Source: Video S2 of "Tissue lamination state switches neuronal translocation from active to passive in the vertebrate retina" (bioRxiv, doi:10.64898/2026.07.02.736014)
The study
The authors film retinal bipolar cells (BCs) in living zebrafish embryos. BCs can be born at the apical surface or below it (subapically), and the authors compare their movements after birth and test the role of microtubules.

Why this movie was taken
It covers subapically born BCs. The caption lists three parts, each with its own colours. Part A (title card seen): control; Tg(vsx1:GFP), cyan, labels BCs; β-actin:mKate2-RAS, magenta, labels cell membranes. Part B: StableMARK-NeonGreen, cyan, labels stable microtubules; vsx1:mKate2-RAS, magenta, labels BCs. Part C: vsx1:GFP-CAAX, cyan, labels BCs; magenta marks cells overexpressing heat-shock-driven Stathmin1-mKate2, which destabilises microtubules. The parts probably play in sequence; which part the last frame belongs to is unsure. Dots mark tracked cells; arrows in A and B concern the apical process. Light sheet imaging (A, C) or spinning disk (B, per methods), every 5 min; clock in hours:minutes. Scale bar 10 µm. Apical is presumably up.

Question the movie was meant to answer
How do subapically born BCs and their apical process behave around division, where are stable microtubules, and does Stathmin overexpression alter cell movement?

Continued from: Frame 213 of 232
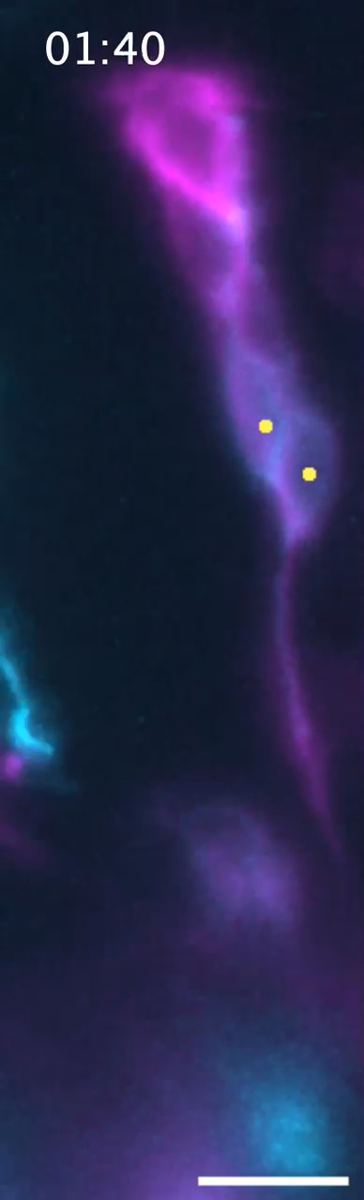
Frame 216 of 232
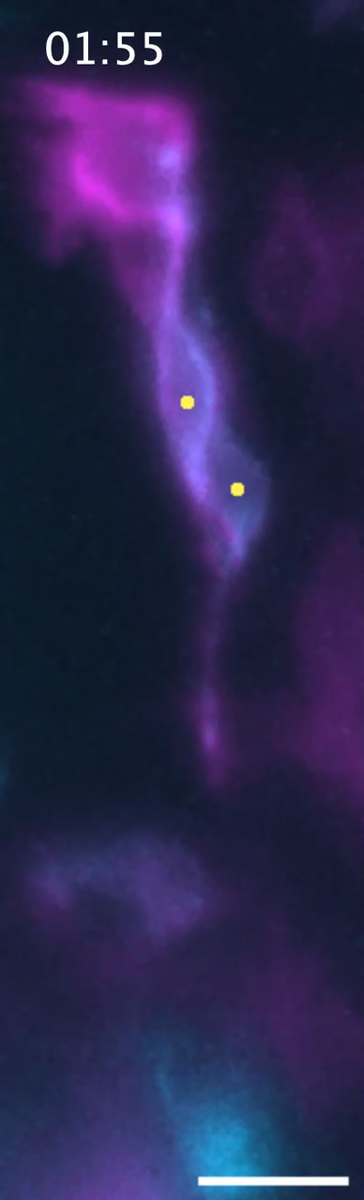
The daughters are uncoupling in depth. Their gap widens from about 3 to 6 µm as the upper one elongates and rises about 1.5 µm, mostly after 01:45, while its sister sinks nearly 2 µm by 01:50 and then recovers less than half. The apical neighbour and the deep vsx1-positive cell settle about 1 µm basally, so against them the upper daughter climbs roughly 2.5 µm and its sister barely moves. This could be the start of a staggered climb like the control's, or elongation past a crowded sister.

The apical attachment is clearer: a vsx1:GFP-CAAX process runs up the neighbour's flank to within about 5 µm of its apical end, carrying two swellings by 01:55. Stathmin1 excess therefore has not eliminated this process, though residual microtubules may support it.

At 01:45–01:50 the basal process seems to bypass the lower daughter's pointed base, so the upper daughter may own it. It swells near its tip and looks shorter, though its end may be leaving the plane.

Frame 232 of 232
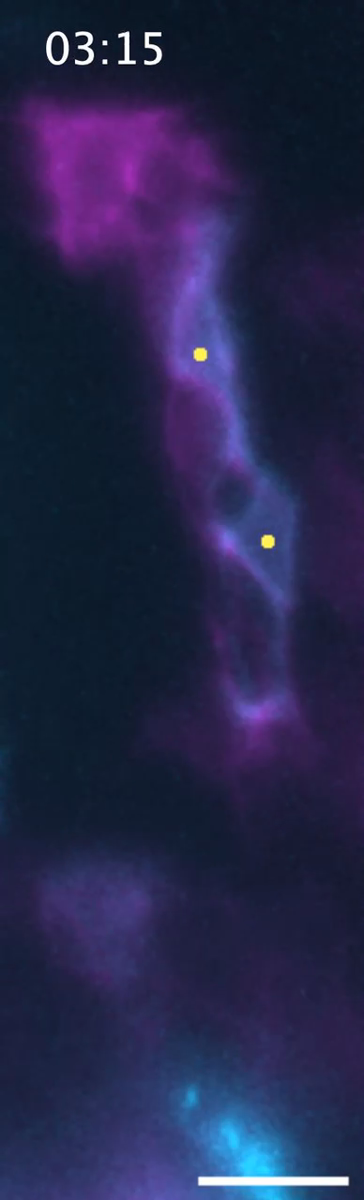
The daughters pull apart instead of making a paired apical climb. Until 02:50 the upper one mostly shuttles 2–4 µm up and down; by 03:00 it jumps about 6 µm apically, then sinks nearly 2 µm, for a net rise of about 3 µm. Its sister ends about 3.5 µm more basal, so their gap grows from 6 to over 12 µm while the apical neighbour settles only about 1 µm. The staggered climb I suggested has not followed.

By 03:15 a GFP-poor, Stathmin1-labelled oval lies between the tracked centres. It could be a wedged neighbour or part of the upper daughter, so pushing, or an overestimated jump, remains possible. From about 02:00, and clearly by 02:25, a gap opens between two basal strands, so the lower daughter probably has its own process. By 03:15 they meet in a U-shaped end, perhaps around an unlabelled cell.

Stathmin1 excess therefore spares motility and processes. The back-and-forth is not distinctive: the part A sisters reversed about as often and drifted about 8 µm apart before rejoining, though steps are somewhat larger here. Such wandering fits somata displaced by neighbours without needing intact microtubules; the final separation could reflect local crowding or microtubule loss, and one pair cannot tell.

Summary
Vsx1-positive precursors divide below or near the apical surface, and their daughters then shift both ways along the apicobasal axis, linked to the tissue by thin processes. In control part A, the rounding mother's apical process thins at 00:05 and is lost from view by 00:10–00:15, while the basal one persists. Two daughters are present by 00:20 and sink about 8–9 µm by 00:50, as the upper one regrows an apical taper. They jostle, then climb about 7 and 11 µm one after the other, between about 01:40 and 03:30, ending within a few µm of their birth depths.

In part B, the apical process again disappears, by 00:35, while a spindle-like pair of StableMARK foci turns from crosswise to apicobasal. By 01:05 the daughters are stacked and the upper has an apical taper. They climb about 2 and 5 µm by 02:00, with StableMARK moving from their interface to their apical side. The later rise and fall of 2–3 µm largely follow the surrounding tissue.

In part C, the Stathmin1-expressing cell has divided by 00:10. Its daughters descend about 13–14 µm by 00:50, then wander and separate to over 12 µm by 03:15. The driving force remains unresolved, but back-and-forth paths favour displacement by neighbours over steady self-propulsion.

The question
The movie answers this partly. In both controls the apical process retracts or becomes too thin to see at mitosis and an apical taper then reappears, whereas the basal process persists (frames 50, 103–132). Both control pairs make an apical climb against nearby landmarks (frames 82, 153), but the part B rise after 02:00 is shared with its surroundings (frame 172).

StableMARK labels the probable spindle and then caps the apical side of the somata (frames 132–172); a continuous bundle inside an apical process is not shown.

With Stathmin1, division, basal descent and processes persist (frames 212–232), which argues against a strict need for intact microtubules and agrees with the authors' caption, which calls this translocation microtubule-independent. The daughters' separation is not clear evidence of a defect, because control sisters also reverse often and separated by about 8 µm before rejoining. One pair, without a microtubule readout, cannot establish or exclude an effect.

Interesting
1. Sisters move independently. In part A the lower daughter waits, then climbs to its sister's level or slightly above; with Stathmin1 they separate. Unequal attachments or local crowding could explain this. I am confident of the staggering, but not of its cause. Sparse two-colour sister labelling, and laser-cutting one process or ablating a neighbour, would test it.

2. The two attachments behave differently at mitosis: the apical one is released and regrown, the basal one is kept. The basal process may hold a daughter's place in the inner plexiform zone while its soma moves. Persistence is fairly certain in part B; inheritance by one daughter is only probable. In part C the early process looks more like the Stathmin1-bright neighbour's, so the daughters may grow along it. Photoconverting the mother's process before mitosis, then severing it, would test this.

3. The apical StableMARK cap coincides with enriched vsx1:mKate2-RAS and persists whether the somata rise or sink. It may mark a centrosome–Golgi complex that polarises process growth rather than one that sets soma direction. Confidence is moderate for the overlap and low for the identity. Centrin and Golgi markers, with a low-level microtubule probe to exclude StableMARK's own stabilising effect, would test it.

